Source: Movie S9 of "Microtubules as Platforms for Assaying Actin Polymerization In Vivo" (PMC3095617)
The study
The authors fuse candidate actin regulators to a microtubule-binding domain (MBD, from the C-terminus of human MAP4) and an EGFP tag. The fusions are meant to place each candidate on microtubules in living cells, to test what it does to actin there.

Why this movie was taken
It tests cortactin, a protein that binds both actin filaments and the Arp2/3 complex. A live cell (B16-F1 mouse melanoma, the line used for this assay, plated on laminin) co-expresses full-length mouse cortactin as EGFP-MBD-cortactin and mCherry-actin. Imaging is by epifluorescence. The two panels show the same cell in greyscale: left, 'MBD-Cttn' (the EGFP-tagged fusion); right, 'Actin' (mCherry-actin). There are 50 frames; the printed clock is in seconds, has no number in the first frame (presumably 0) and reads 490 in the last, which would be about 10 s per frame. Scale bar 10 µm.

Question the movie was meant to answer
Where are the cortactin fusion and actin found in the cell over time, and does actin accumulate on microtubules carrying the fusion?

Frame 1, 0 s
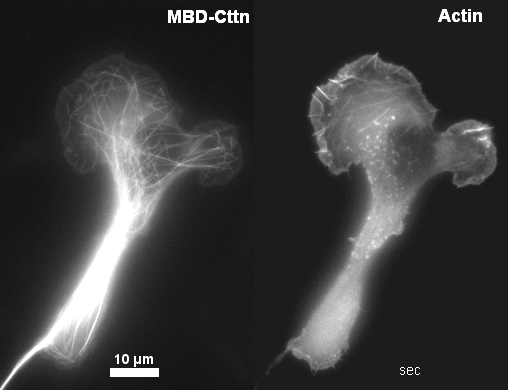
Cortactin binds Arp2/3 complex through its acidic N-terminus and actin filaments through its repeats. In other work it stabilises Arp2/3 branches and on its own activates the complex only weakly (PMC3762189), so whether it can start actin assembly at a site by itself is an open question. Here the MBD forces it onto microtubules, which normally carry little actin. If cortactin were sufficient to recruit or nucleate filaments there, mCherry-actin should trace the microtubule array.

The cell is polarised and spread, with a broad front, a smaller side lobe and a long trunk ending in a thin tail. The fusion decorates microtubules, which splay as single curving fibres into both lobes and pack into the trunk, where the signal saturates and hides detail. It also faintly marks the lamellipodial rims, so some fusion probably still reaches its normal site in the branched network.

Actin is organised quite differently. It forms a thin lamellipodial rim crossed by bright microspike bundles, with fine arcs behind it, and puncta cluster beside a dim oval at the junction of the lobes and trunk. That oval is dim in both signals yet crossed by sharply focused microtubules, so it is more likely thin cytoplasm than the nucleus, which may lie in the thick trunk. The puncta may be actin on endocytic sites or vesicles. No actin fibres visibly copy the microtubules, so at this moment tethered cortactin is not building detectable actin along them. The trunk is too thick and blurred to judge.

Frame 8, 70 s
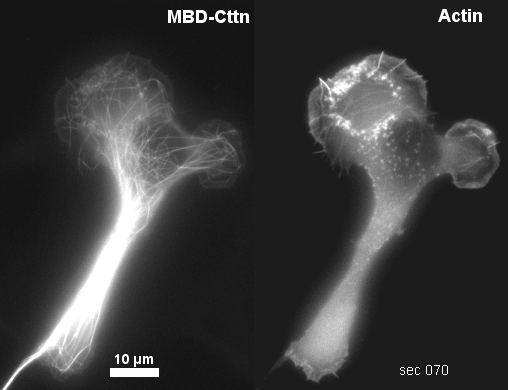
The front lobe has switched on a burst of local actin assembly. Puncta gather along the border of the dim oval and a few appear near the front by 20 s, and by 40 s they form a broken ring between the lamellipodium and the oval. The patches then multiply and brighten until their total area has roughly tripled by 70 s, most densely behind the leading rim, while the ring keeps roughly its size around a zone of fine arcs. This patchy growth suggests many separate, probably Arp2/3-driven sites, as in podosome-like rosettes; endocytic patches or an early dorsal ruffle are alternatives.

The fusion turns granular over the same patches by about 40 s, so some cortactin probably joins them, as native cortactin does in podosomes. Microtubules remain fibrous, and actin still does not trace them, so the burst does not show that tethered cortactin nucleates actin along microtubules.

Meanwhile, the front lobe's rear flank loses its ruffled lamellipodium and draws back, leaving thin spikes that are probably retraction fibres. The trunk's broad end instead pushes out by about 2 µm behind a ruffled, spiky edge, so the cell is still protruding at both ends.

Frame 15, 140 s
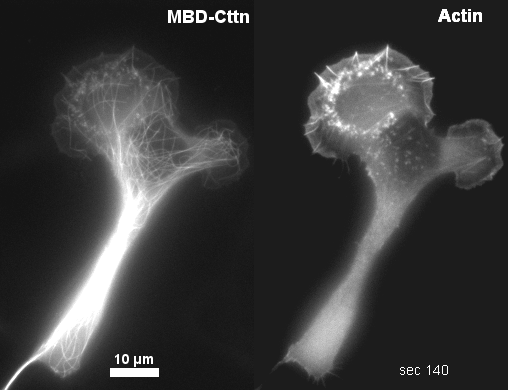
The front lobe now keeps its actin patches in place while rebuilding protrusion around them. The ring holds its size and position, but its confluent forward part resolves into a thinner band of separate puncta; total patch area peaks near 100 s and is about a tenth lower by 140 s, so turnover is probably catching up with assembly. A ring that stays put for over a minute argues against a travelling dorsal ruffle. Within it the pattern of puncta is renewed over roughly 20 to 40 s, so the ring is a maintained zone of turnover, and either short-lived podosome-like sites or endocytic patches could produce it.

Outside the ring, microspikes sharpen and multiply as the lamellipodium re-forms along the retracted rear flank and advances on the opposite flank. The side lobe's folded ruffle flattens by 120 s and spreads into a thin rim.

Fusion puncta become clearer and match ring patches, and the fusion also faintly follows microspikes. Fusion and actin change together within one 10 s frame, so cortactin may arrive with assembly or bind filaments just formed. Individual microtubules cross the ring's interior, yet actin there stays smooth and does not copy them. This clear region strengthens the case that tethered cortactin alone does not visibly gather actin.

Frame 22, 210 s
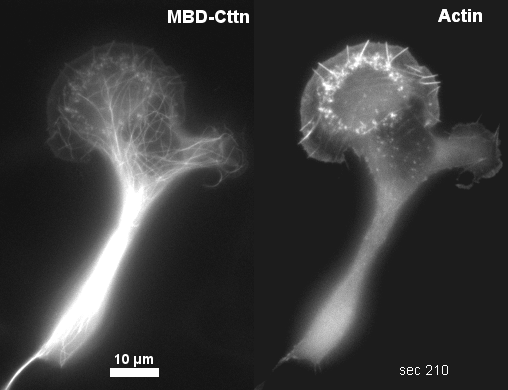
The cell is now redistributing its spread area: the front lobe gains ground while the side lobe and rear give it up. The front lamellipodium widens and smooths, advancing about 2 µm along much of its edge, with microspikes still embedded, as expected if branched assembly outpaces retrograde flow. The forward part of the patch ring moves up behind this edge by about 1 to 2 µm, while its trunk-facing part stays where it was and loses patches. The ring is therefore stretching forward with the front, which suggests that new patches assemble at a set distance behind the leading edge rather than at fixed, anchored sites.

The side lobe loses its even rim. By 180 s a gap opens in its trunk-facing margin, leaving a looped strand that is probably still held by adhesion. The broad rear end narrows and draws in by about 2 µm, probably through adhesion release and contraction.

More microtubules become visible inside the ring, yet actin there remains smooth. A microtubule curls along the side lobe's loop, where actin is also present, but both may simply be confined to the same thin strand, so this overlap is weak evidence for recruitment.

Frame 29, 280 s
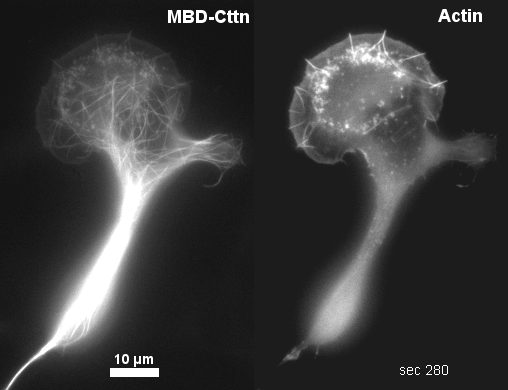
The cell is turning its lopsided spread into net forward movement. The front lamellipodium advances by roughly 2 µm, while the broad rear end draws in by about 4 µm and leaves a thin, actin-containing remnant along the tail, consistent with adhesion release and contraction. The side lobe loses most of its actin rim and narrows, so protrusion there is losing out.

As the front advances, some microspikes tilt and converge at shared tips, probably by lateral drift and cross-linking. On the side-lobe-facing flank, one such focus joins a long bundle running inward. Patches on the ring's forward side move about another 2 µm ahead, keeping pace with the edge, while its trunk-facing side becomes sparse. New sites are therefore probably still assembling behind the advancing rim.

Straight, parallel actin fibres sharpen behind the ring, but they do not match the curving microtubules. The curled microtubule persists as most actin in the side lobe's loop disappears, further weakening the case for recruitment there.

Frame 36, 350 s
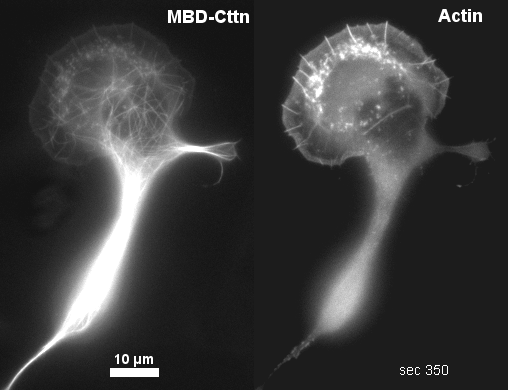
The cell continues its net forward movement, with branched assembly driving the front while the rear and side lobe collapse. The front lamellipodium advances another 2 µm or so and fills the notch where the lobe meets the trunk. The trunk's broad end draws in by about 2 µm, and its actin remnant stretches into a beaded strand along the tail. Microspikes that had converged mostly separate into evenly spaced, radial bundles, so that convergence was transient.

The patch band follows the advancing front, with matching fusion puncta, while the smooth actin zone recedes from the trunk, leaving a growing actin-poor area. This favours repeated assembly and loss of patches over fixed sites.

The side lobe's neck thins by more than half, probably through loss of adhesion, gathering its microtubules into a bright cable. Actin does not brighten along that cable, nor does it copy the dense microtubule mesh in the actin-poor area. With so little background there, this is the clearest evidence yet that tethered cortactin does not visibly accumulate actin.

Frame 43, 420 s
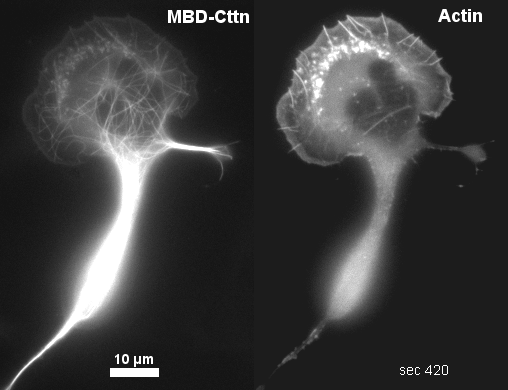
The cell continues forward, and its actin patches are being remodelled into a front-only band. The lamellipodium gains roughly another 1.5 µm at the leading edge and spreads into rounded lobes on both flanks, while the trunk's broad end draws up by about 3.5 µm. Puncta on the trunk-facing side disappear progressively, leaving a crescent behind the front whose total patch area hardly changes. Disassembly on the trunk side is probably no longer balanced by new, branched assembly, whereas at the front the two still balance. Some microspikes lean together again, so convergence is recurrent rather than a single episode.

The side lobe's neck thins further, with short spikes at its base that are probably retraction fibres. Its microtubule cable stays intense, yet actin on the strand is faint and beaded. The hooked microtubule beside it shortens from its free end, leaving an isolated actin speck where the loop's tip was, probably a scrap still adhering to the substrate.

The actin-poor area grows into rounded patches. Diffuse fusion signal dips there only slightly, by about 10 to 25% against about 60% for actin, but glow from the trunk and lobe may fill it in, so thin cytoplasm may still contribute. Microtubules converge on a few star-shaped foci around this area, and actin forms no matching arms. A straight actin fibre remains detectable across it, while the curving microtubules beside it still carry no visible actin. Detection limits alone therefore poorly explain the lack of recruitment, although very sparse filaments could be missed.

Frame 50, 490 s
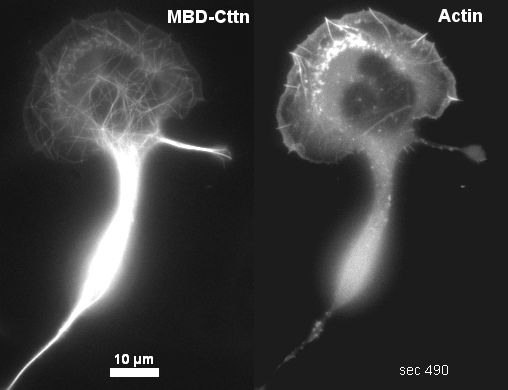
The cell keeps crawling forward while its patch zone shrinks further toward the front. The front lamellipodium gains about another 1 to 2 µm and fills the notch beside its outer flank lobe, and the trunk's broad end draws up by about 3 µm. Patches on the outer flank dwindle to small puncta while the front ones persist, so disassembly is probably outpacing renewal on the flank; total patch area falls by only about a tenth. Microspikes become fewer and again converge at shared tips, probably through lateral drift and cross-linking. New actin puncta appear along the trunk's margin, possibly endocytic or small adhesive sites.

At the side lobe, the hooked microtubule keeps shortening, now from about 4 µm to almost nothing by 490 s, through depolymerisation or withdrawal of its strand.

Microtubules now curve around one rounded actin-poor patch, so an organelle or vacuole excluding cytoplasm is an alternative to thin cytoplasm.

To the end, cortactin fusion marks the actin patches, yet the microtubules carrying it gather no visible actin. In this cell, tethered cortactin is thus insufficient for detectable recruitment or nucleation; sparse filaments and the saturated trunk remain unresolved.

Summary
The fusion labels microtubules through its MBD, while mCherry-actin reports a separate system of lamellipodium, microspikes and patches. At 0 s the cell had a broad front, a side lobe and a long trunk. From about 20 to 100 s the front lobe assembled a ring of actin patches, probably Arp2/3-driven, and their area roughly tripled; matching fusion puncta were visible by 40 s. From about 140 s the lamellipodium advanced steadily, gaining about 9 µm over the movie. The trunk's broad end first pushed out by about 2 µm, then drew in by about 15 µm, mostly after 210 s, presumably through adhesion release and contraction. The side lobe lost its actin rim by 280 s, its neck thinned by 350 s, and it ended as a thread with a small terminal swelling.

The ring's forward side moved up with the leading edge from about 140 s while its trunk-facing side was lost, leaving a front crescent by 420 s that was only about a tenth smaller by 490 s. Patches probably assembled behind the advancing edge and disassembled rearward. The dim area between the lobes is more likely thin cytoplasm than the nucleus: microtubules cross it in sharp focus and its shape changes, so the cell body is probably in the thick trunk.

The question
In this cell, the answer is no: the fusion occupies microtubules throughout, but actin does not visibly accumulate on them. The best evidence comes from 140 s (microtubules crossing the ring's smooth interior), 350 s (the mesh in the actin-poor area, and the side-lobe cable) and 420 to 490 s (microtubule foci without matching actin). Away from patches, actin over microtubules exceeds a displaced control by at most about 1% of local actin. In the study's MBD-VVCA cell (Movie S1), which does build actin on microtubules, the same comparison gives about 5% and the two patterns are plainly alike.

The fusion also appears at actin patches and faintly along microspikes. With MBD alone (Movie S3) the patches carry almost no tag, so the cortactin part probably brings the fusion there. It rises and falls with patch actin within 10 s, so which comes first is not resolved.

The movie answers the localisation part clearly and the accumulation part only partly. It shows one cell, the trunk is saturated and blurred, and sparse filaments could be missed. It cannot show Arp2/3 complex, but in a companion cell (Movie S10) the Arp2/3 subunit p16B marks the rim and puncta without visibly tracing the microtubules.

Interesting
1. A patch ring forms in under two minutes, then becomes a front crescent (20–420 s). Its front pattern of puncta is half renewed in about 20 s, fast for anchored podosomes, so endocytic or other short-lived patches are as likely. Similar patches occur with MBD alone, so excess cortactin need not cause them. I am fairly confident of local assembly and loss, but not of identity. Test with clathrin, vinculin or Tks5 labelling, an Arp2/3 inhibitor and TIRF.

2. The side lobe's thread keeps an intense microtubule cable after most actin has gone (350–490 s). Microtubules, perhaps stabilised by the MBD, may hold it out, or adhesion at its tip may. The observation is firm, the mechanism a guess. Test with nocodazole, laser cutting, and a non-MBD microtubule label.

3. Rounded actin-poor patches grow behind the crescent (420–490 s), with microtubules curving around one and diffuse fusion signal only slightly reduced. These could be vacuoles, large macropinosomes or thinned cytoplasm. I have low confidence in choosing between them. Test with fluorescent dextran, a membrane dye, a DNA stain and confocal sections.

